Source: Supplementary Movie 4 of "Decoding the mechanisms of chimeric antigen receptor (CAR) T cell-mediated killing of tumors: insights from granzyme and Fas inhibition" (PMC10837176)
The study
The authors ask which cytotoxic mechanisms individual human CAR T cells use against tumour cells, by inhibiting granzymes or blocking Fas ligand and following single effector-target pairs by time-lapse imaging in nanowell grids (TIMING).

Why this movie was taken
It is one example from the single-cell comparison of SkOV3-CD19 with SkOV3-CD19-PI9 targets, without added inhibitors. The target is a human ovarian cancer cell engineered to express CD19 and to overexpress PI9, a granzyme B inhibitor. The effector is a CD19-specific 4-1BB CAR T cell made from donor blood cells. One nanowell is shown, with fluorescence over brightfield: target red (PKH26 dye; the PI9 construct also carries mCherry), effector green (PKH67), death marker purple (Annexin V Alexa Fluor 647). The printed clock is HH:MM, from 00:00 to 07:12; the Methods give 73 time points, so about 6 min apart. Scale bar 25 µm. Text beside the well is annotation.

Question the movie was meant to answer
How do the CAR T cell and the PI9-overexpressing target behave over time, do they make contact, and does the death marker signal change in either cell, and when?

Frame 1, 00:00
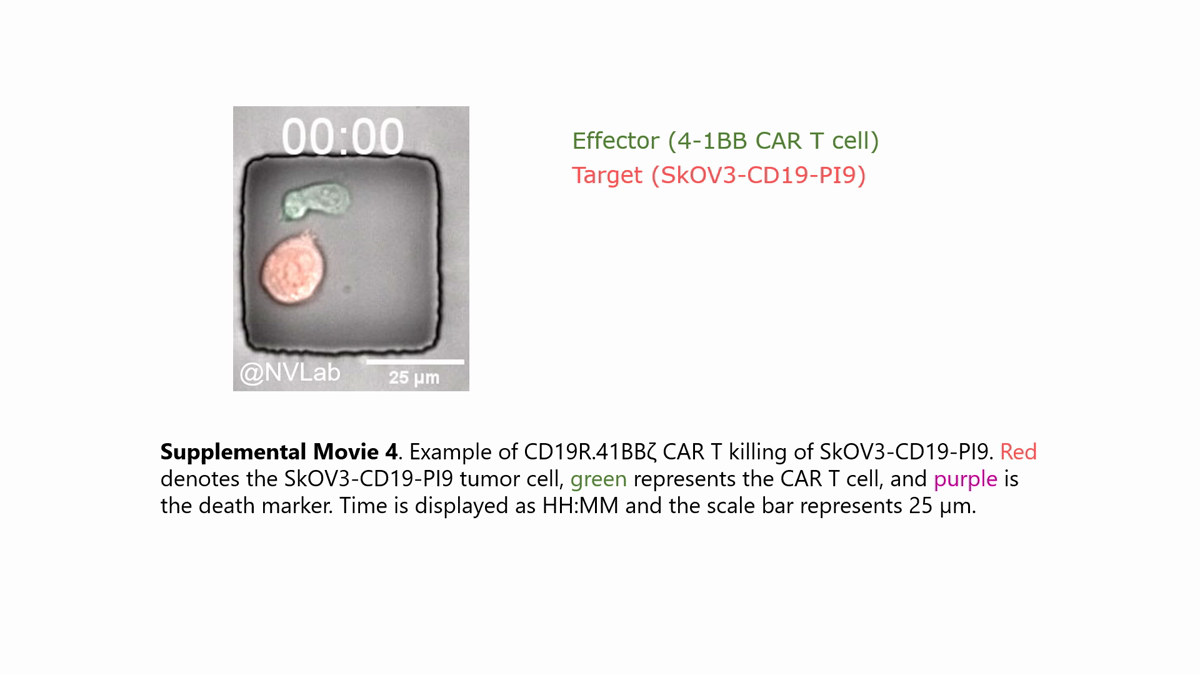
One CAR T cell and one ovarian cancer cell share a nanowell, so whatever happens to the target can be traced to a single killer. The T cell's receptor binds CD19 on the tumour cell and signals through CD3ζ and 4-1BB. In other work, such contact builds a synapse where the T cell secretes perforin and granzymes; perforin lets granzyme B into the target, where it activates caspases and cleaves Bid. Fas ligand on the T cell can instead trigger caspase-8 through Fas. This target overexpresses PI9, which inactivates granzyme B, so the pair tests whether killing still occurs, and how fast, when that route is hampered. Annexin V reports death by binding phosphatidylserine once it is exposed on the surface, or reachable through a ruptured membrane.

At the start both cells look alive, with no Annexin V signal on either. The T cell is elongated to about 18 µm and constricted near one end, the polarised form of a crawling lymphocyte, though a still frame cannot show its direction. The target is rounded, about 17 µm across, with an intact outline and a small ruffled protrusion on the side facing the T cell. A gap of a few micrometres separates them, so no synapse is visible yet.

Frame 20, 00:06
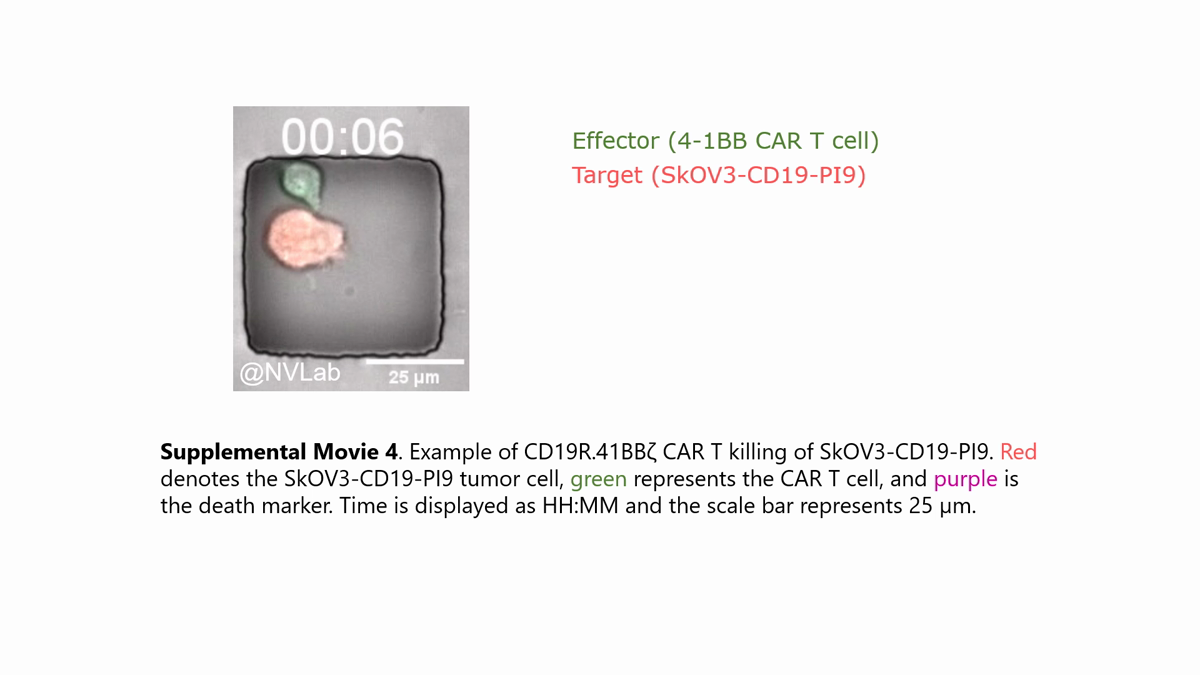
The two cells close the gap and make their first apparent contact. The T cell has shortened from its elongated crawling form into a teardrop about 12 µm long, and its narrow tip reaches the target's edge. The tip could be a probing protrusion whose receptors are beginning to bind CD19, or the trailing uropod, since the cell body has shifted away from the target, toward the well wall. The contact is narrow, so a mature, spread synapse is not evident.

The target does much of the approaching: its body moves about 8 µm toward the T cell and stretches to about 20 µm, with its ruffled protrusion now pointing sideways. Such ruffling usually reflects actin-driven membrane activity, so the tumour cell is probably moving itself, although a loosely attached cell could also be pulled or drift. A faint strand left behind it may be a retraction fibre. Neither cell shows Annexin V, so there is no sign of a lethal hit yet.

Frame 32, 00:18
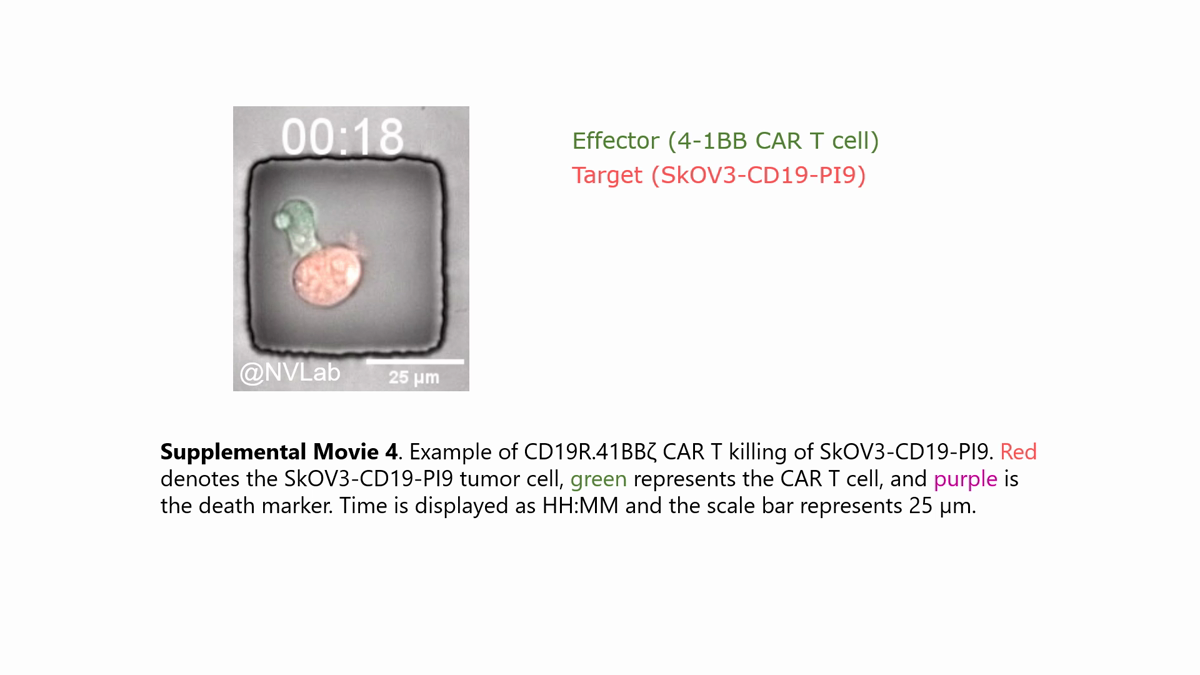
The CAR T cell turns its first touch into a stable attachment, with contact persisting over 12 minutes. The T cell first rounds against the target, then lengthens to about 14 µm, and its narrow tip becomes a broader, paler end, roughly 5 µm wide, against the tumour cell. This fits receptors binding CD19 and actin spreading the contact, probably an early synapse, though brightfield cannot show granules or secretion. The lasting contact makes a leading, probing tip more likely than the uropod; the new round knob near the opposite end could be the uropod or a membrane bleb.

The two cells move together about 10 µm away from the well wall, so they are probably adherent. The target may be crawling with the T cell in tow, or the T cell may be pushing it. The target becomes more compact but keeps its ruffles and smooth outline, and neither cell shows Annexin V, so attachment has not yet produced detectable death.

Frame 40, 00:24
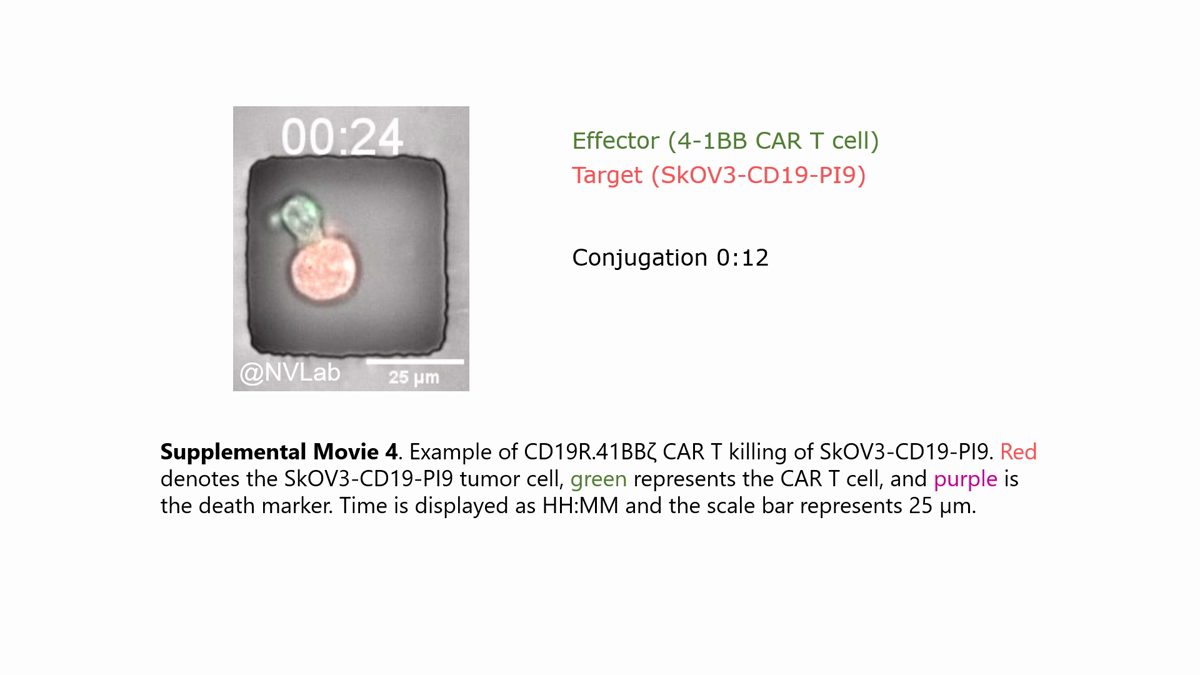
The CAR T cell keeps its grip on the tumour cell while the target draws into a rounder shape. The T cell's pale, narrowed front still joins the target, now for 18 minutes since first apparent contact, but its rear is broader and more compact. The knob is smaller, fitting a dynamic uropod or bleb better than a fixed structure. The interface has not widened clearly, so a fully spread synapse is still not evident. The printed "Conjugation 0:12" probably marks when the authors scored stable attachment, one frame after the first touch.

The tumour cell changes from a tilted oval to a nearly circular body about 17 µm across, with only a faint protrusion left beside the T cell. It is probably retracting its ruffles through actomyosin contraction or weaker adhesion. That could be an early response to attack, but ordinary motility could do the same, and a focus shift limits comparison of internal texture. Neither cell shows Annexin V, so rounding alone is not evidence of death.

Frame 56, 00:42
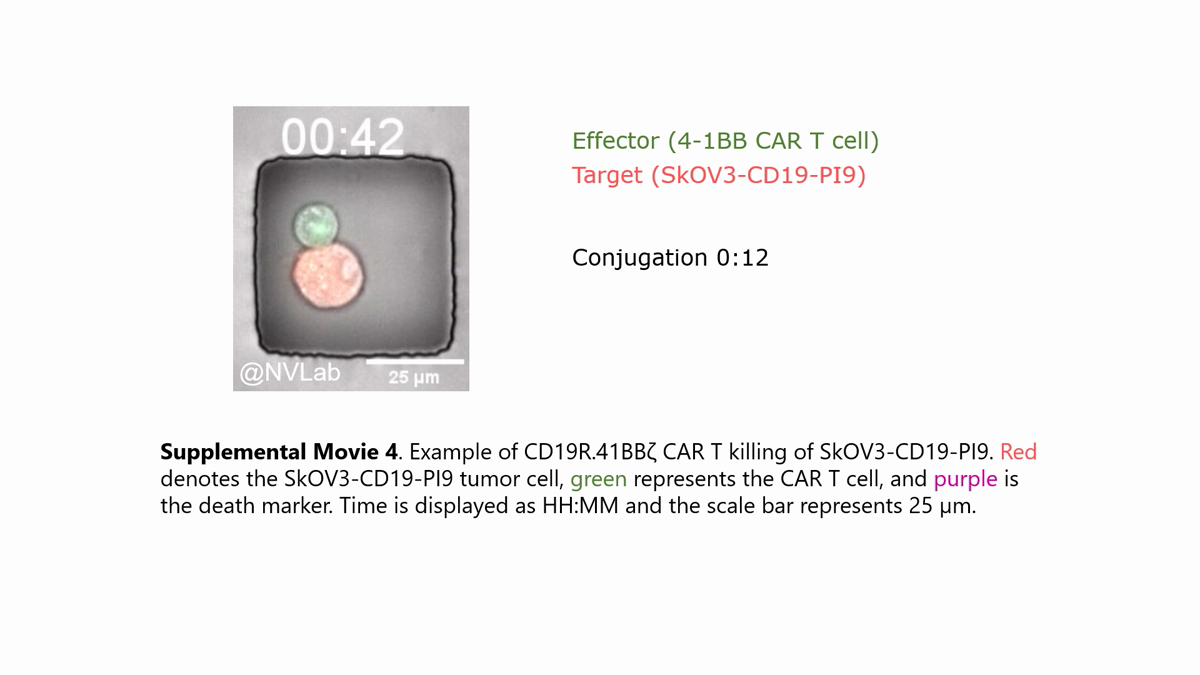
The CAR T cell stops behaving like a crawling cell and settles on its target, now 36 minutes after first touch. By 00:30 it broadens against the tumour cell, with contact roughly 10 µm wide and a lobe folding down beside it. It then retracts the lobe and rounds to about 11 µm, leaving a narrower but persistent contact. In other work, antigen receptor signalling gives T cells such a stop signal. The brightest PKH67 patch shifts from the T cell's side toward the contact; if it marks internalised membrane near the centrosome, this could be polarisation toward a synapse, though simple rotation would look similar.

The target is still active: it extends ruffles or spikes beside the contact, first on one flank and then the other, and withdraws them by 00:42. This weakens the idea that its earlier rounding was a response to attack. A pale, roughly 4 µm compartment, probably a vacuole, has become clear inside it. Neither cell shows Annexin V, so there is still no detectable death.

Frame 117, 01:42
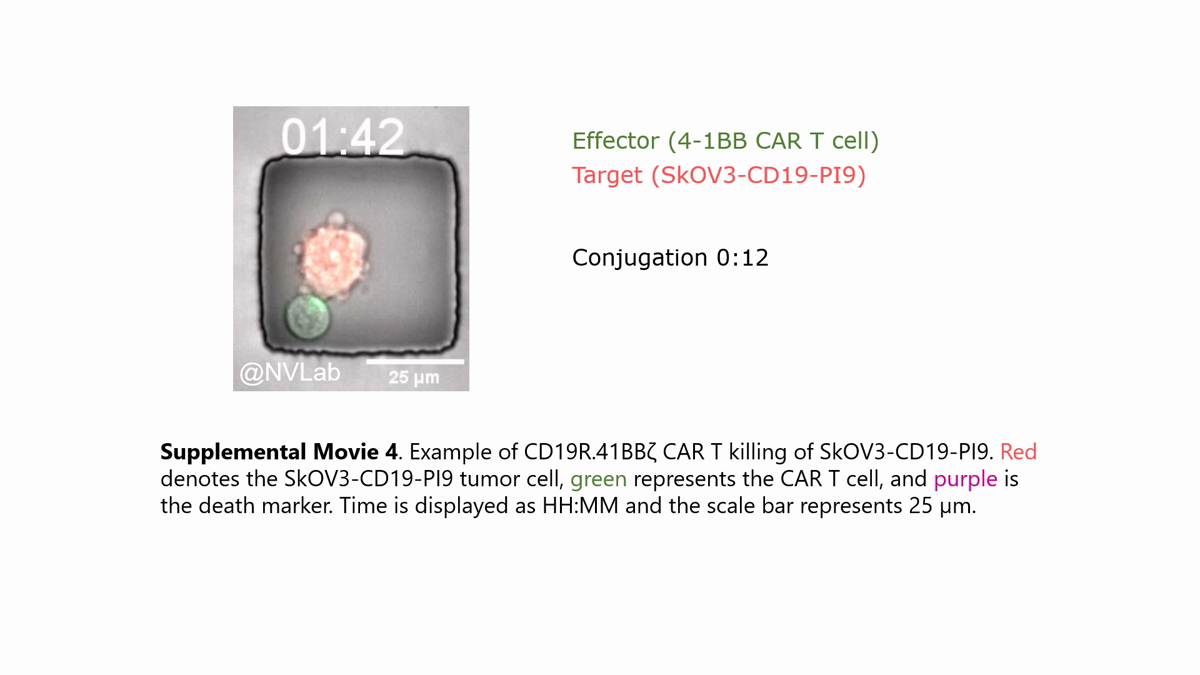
The tumour cell has begun to bleb, the first strong sign that the CAR T cell has harmed it. Until 01:24 the target still looks alive: it sends a protrusion to the well wall, ruffles, and tapers toward the T cell. By 01:30 small blebs appear on the side away from the T cell, about 84 minutes after first touch; by 01:42 rounded blebs up to roughly 3 µm stud much of its edge and its core is slightly smaller and more granular. In apoptosis, caspase-cleaved ROCK1 drives such blebbing [PMC11139034], so PI9 may not have stopped the death programme. Fas, other granzymes or residual granzyme B could be responsible, although high PI9 is reported to blunt Fas killing too, a disputed effect [PMC11222584]; perforin injury could also cause blebbing.

The T cell overlaps the target at 00:48, then rounds up and shifts around it without clearly detaching. Its PKH67 patch points at the target from 00:54 to 01:06, before any bleb, swings aside by 01:18, and faces the target again at 01:42. If the patch marks vesicles near the centrosome, the T cell may have polarised its secretory machinery at least 24 minutes before visible damage and then again, although rolling would look similar. Annexin V remains undetected, so phosphatidylserine exposure lags the blebbing.

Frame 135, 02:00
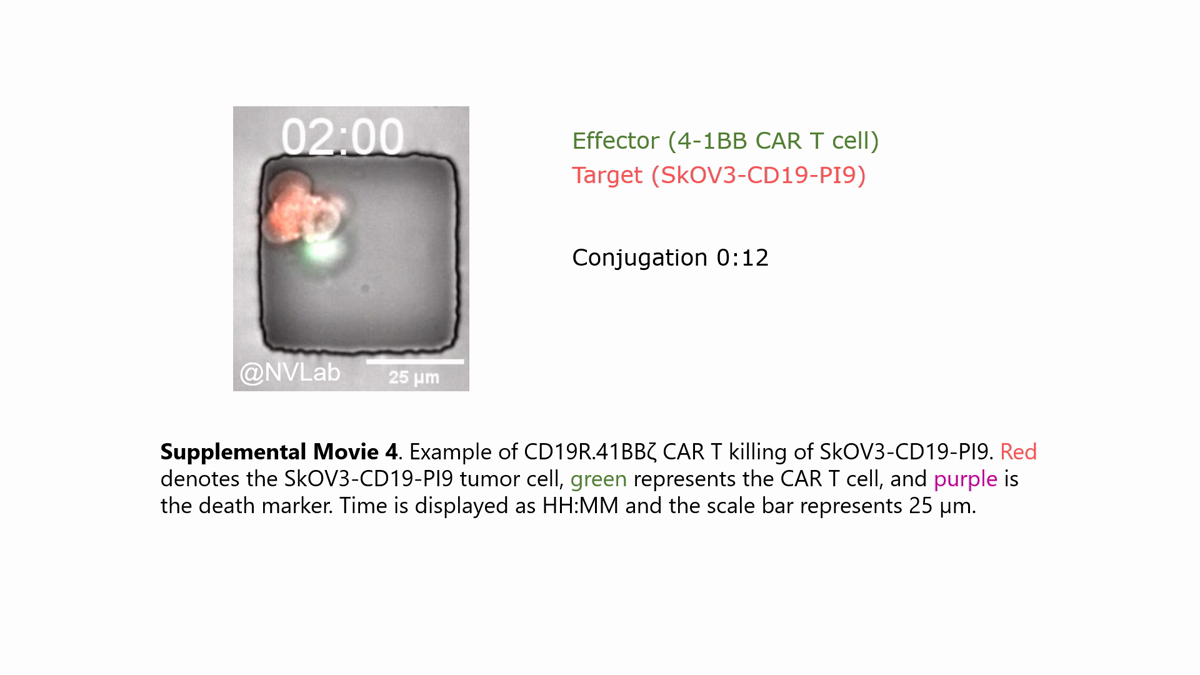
The dying tumour cell progresses from fine surface blebbing to breaking up into large lobes. By 01:48 its body has a lobe more than 10 µm wide, and by 02:00 it is an irregular cluster around a denser core, with a paler swelling beside the T cell. Cortical contraction probably drives cytoplasm into regions where the membrane has come loose from actin. This strengthens the case for apoptosis despite PI9, but does not identify the trigger; perforin-induced swelling could contribute. Annexin V is still undetected, which argues against frank membrane rupture.

The CAR T cell stays attached, its PKH67-bright patch facing the target at 01:48, consistent with a polarised synapse. The pair then turns and moves about 15 µm into the well's corner between 01:54 and 02:00, so the target has probably lost its hold on the floor. The T cell's blurred glow from 01:54 suggests it has been lifted or tipped out of focus, so its brightness need not mean new activation.

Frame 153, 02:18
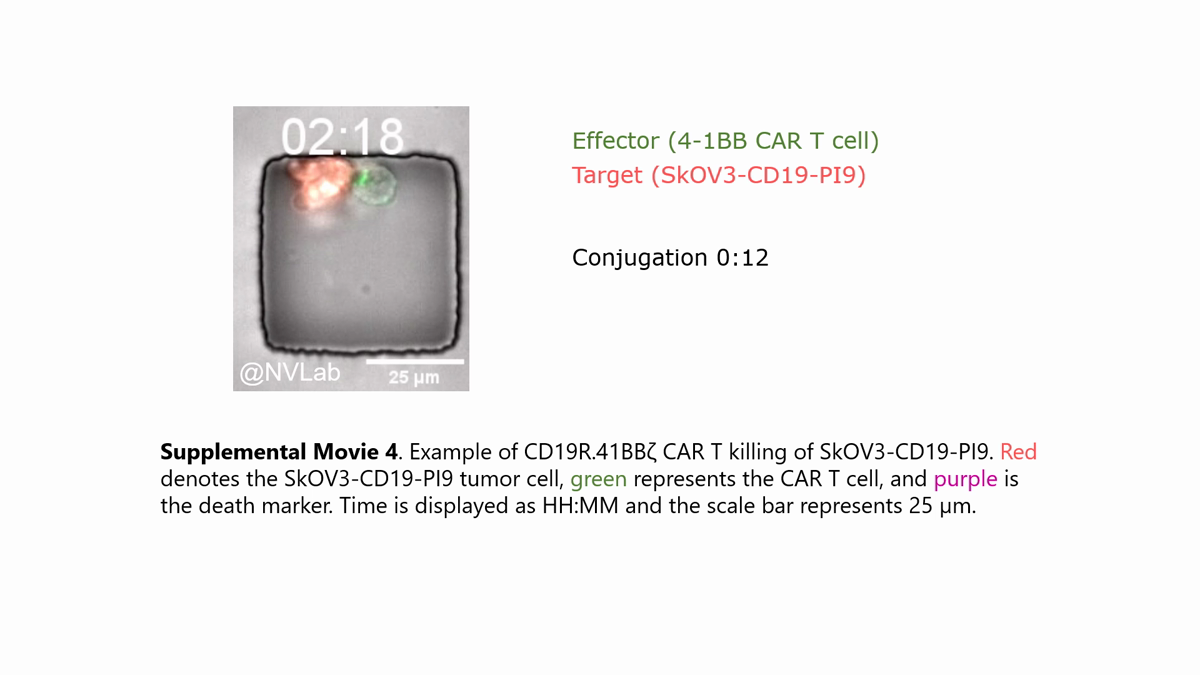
The dying tumour cell breaks its large swellings into many rounded lobes while the CAR T cell stays joined to it, 132 minutes after first touch. At 02:06 coarse lobes project on several sides; by 02:12 pale spherical blebs up to about 6 µm stand clear of a denser core. At 02:18 it is a tighter, refractile knot against the well wall, but this may be the same body seen from another side, since it is tumbling. Continued apoptotic contraction and blebbing fit best. Annexin V is still undetected 48 minutes after blebbing began, so the membrane has probably not ruptured.

The T cell changes sides between successive time points, moving up to about 20 µm in 6 minutes, probably because it crawls around or is carried by the poorly anchored target. At 02:06 a narrow, PKH67-bright neck links it to the target; at 02:12 it is a dazzling blur overlapping one flank, and by 02:18 it is sharply rounded at about 11 µm, so the glow reflects focus and tilt. Its PKH67 patch faces the target at both 02:06 and 02:18 across a narrow contact, which could be a persistent synapse or a uropod still tethered as the T cell tries to leave.

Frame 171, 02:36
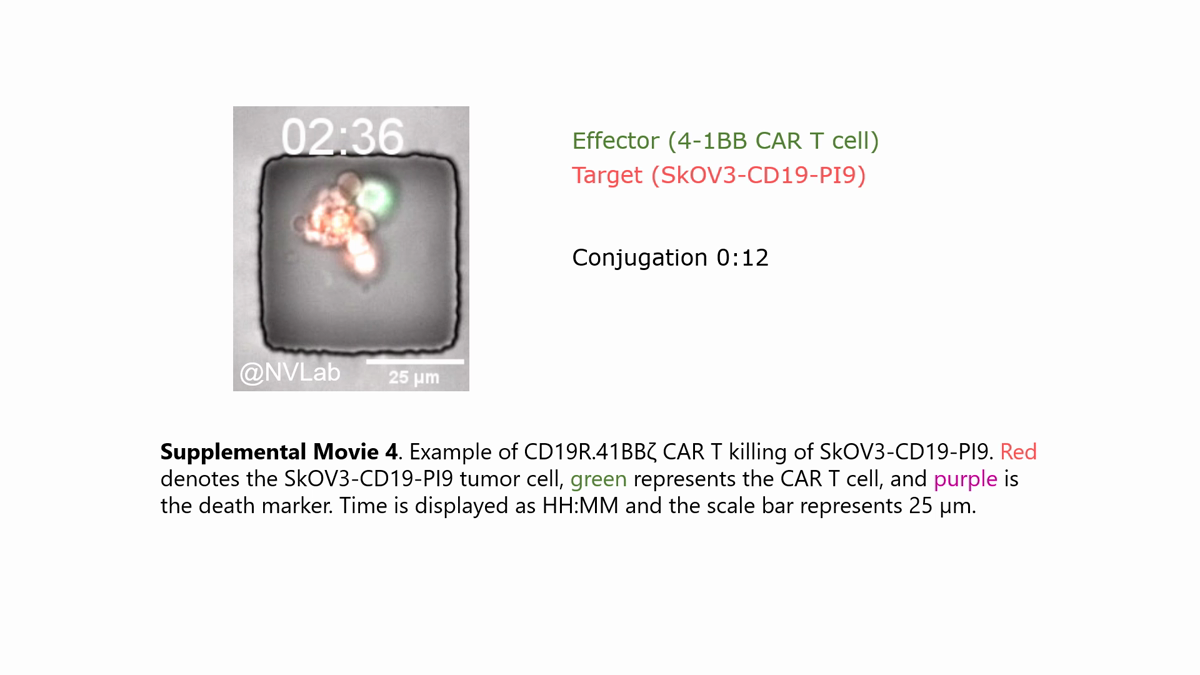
The dying tumour cell opens from a compact knot into a looser cluster, with its separate rounded blebs in view again. The targeted cell blurs at 02:24 and 02:30, with a single bulb standing out at 02:30; by 02:36 a granular core carries pale spherical blebs up to about 6 µm wide and a bright, beaded extension roughly 10 µm long. This looks like an early stage of apoptotic disassembly, in which cortical contraction and membrane detachment sort the contents unevenly: the pale blebs probably hold organelle-poor cytoplasm, while the bright beads may be packed with dye-laden membranes. Swelling from perforin or ion influx could also enlarge the blebs, and turning of the body contributes to the change. The pieces still appear connected, so break-up is not shown. Annexin V remains undetected 66 minutes after blebbing began: either phosphatidylserine exposure is delayed in this cell, or early staining is too weak to detect.

The CAR T cell stays rounded and close. Its PKH67 patch still points into the overlap with the target at 02:24, so a synapse or tether may persist then. By 02:36 the T cell sits next to two pale blebs as the target comes about 10 µm off the wall. Its blur at 02:30 and 02:36 hides whether contact persists; it shows no clear crawling shape or release.

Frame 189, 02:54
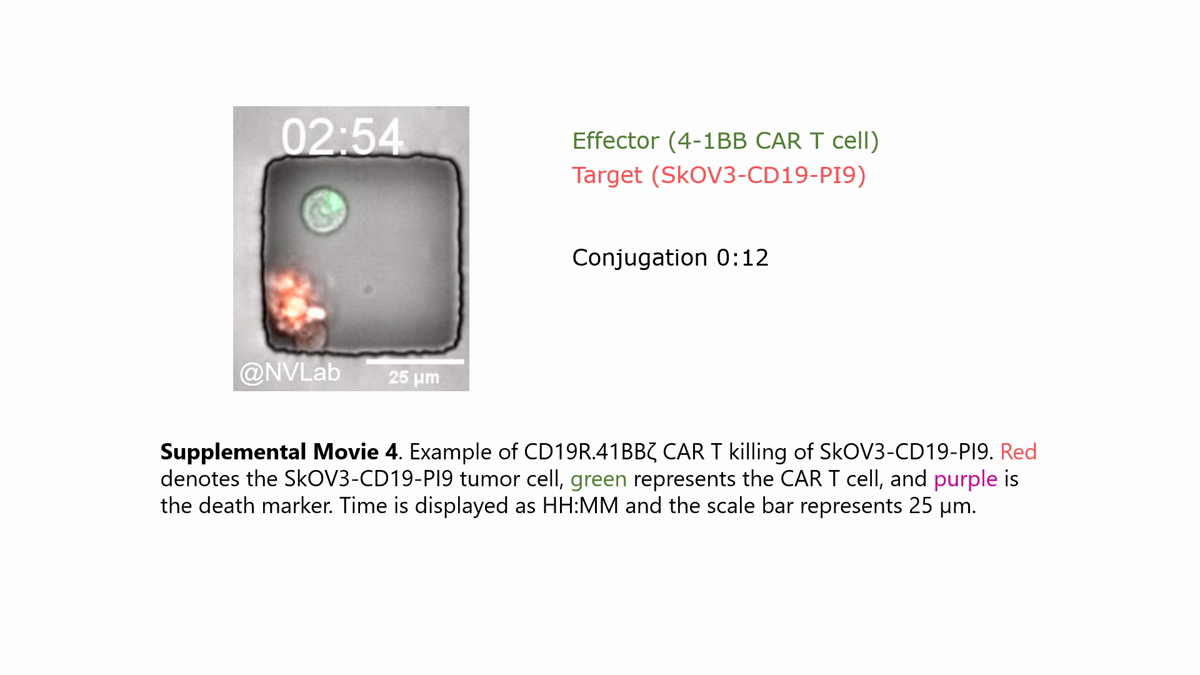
The CAR T cell lets go of its dying target, with the first clear separation at 02:42, about 156 minutes after first touch. A gap of roughly 4 µm opens, narrows to 1 or 2 µm beside a pale bleb at 02:48, and widens to about 10 µm by 02:54. In other work, caspase-driven changes in the target help killer cells disengage, and T cells can also loosen a synapse by shedding engaged receptors [PMC7614748]; release long after blebbing began fits either, though tumbling could have broken a weakened bond. The T cell stays sharply outlined, about 11 µm across and without Annexin V, so it appears to have survived. A small point on the side away from the target at 02:42, possibly a retraction fibre, is gone by 02:48. Its PKH67 patch faces away from the target by 02:54, so nothing suggests a synapse persists.

The target remains one cluster with a pale bleb about 8 µm wide. A fainter, blurred extension about 8 µm long lies along the wall at 02:48, so the beaded process seen at 02:36 may have turned out of focus rather than been shed or retracted. The cluster shifts about 18 µm along the wall in the last 6 minutes, probably drifting unanchored. Annexin V remains undetected 84 minutes after blebbing began.

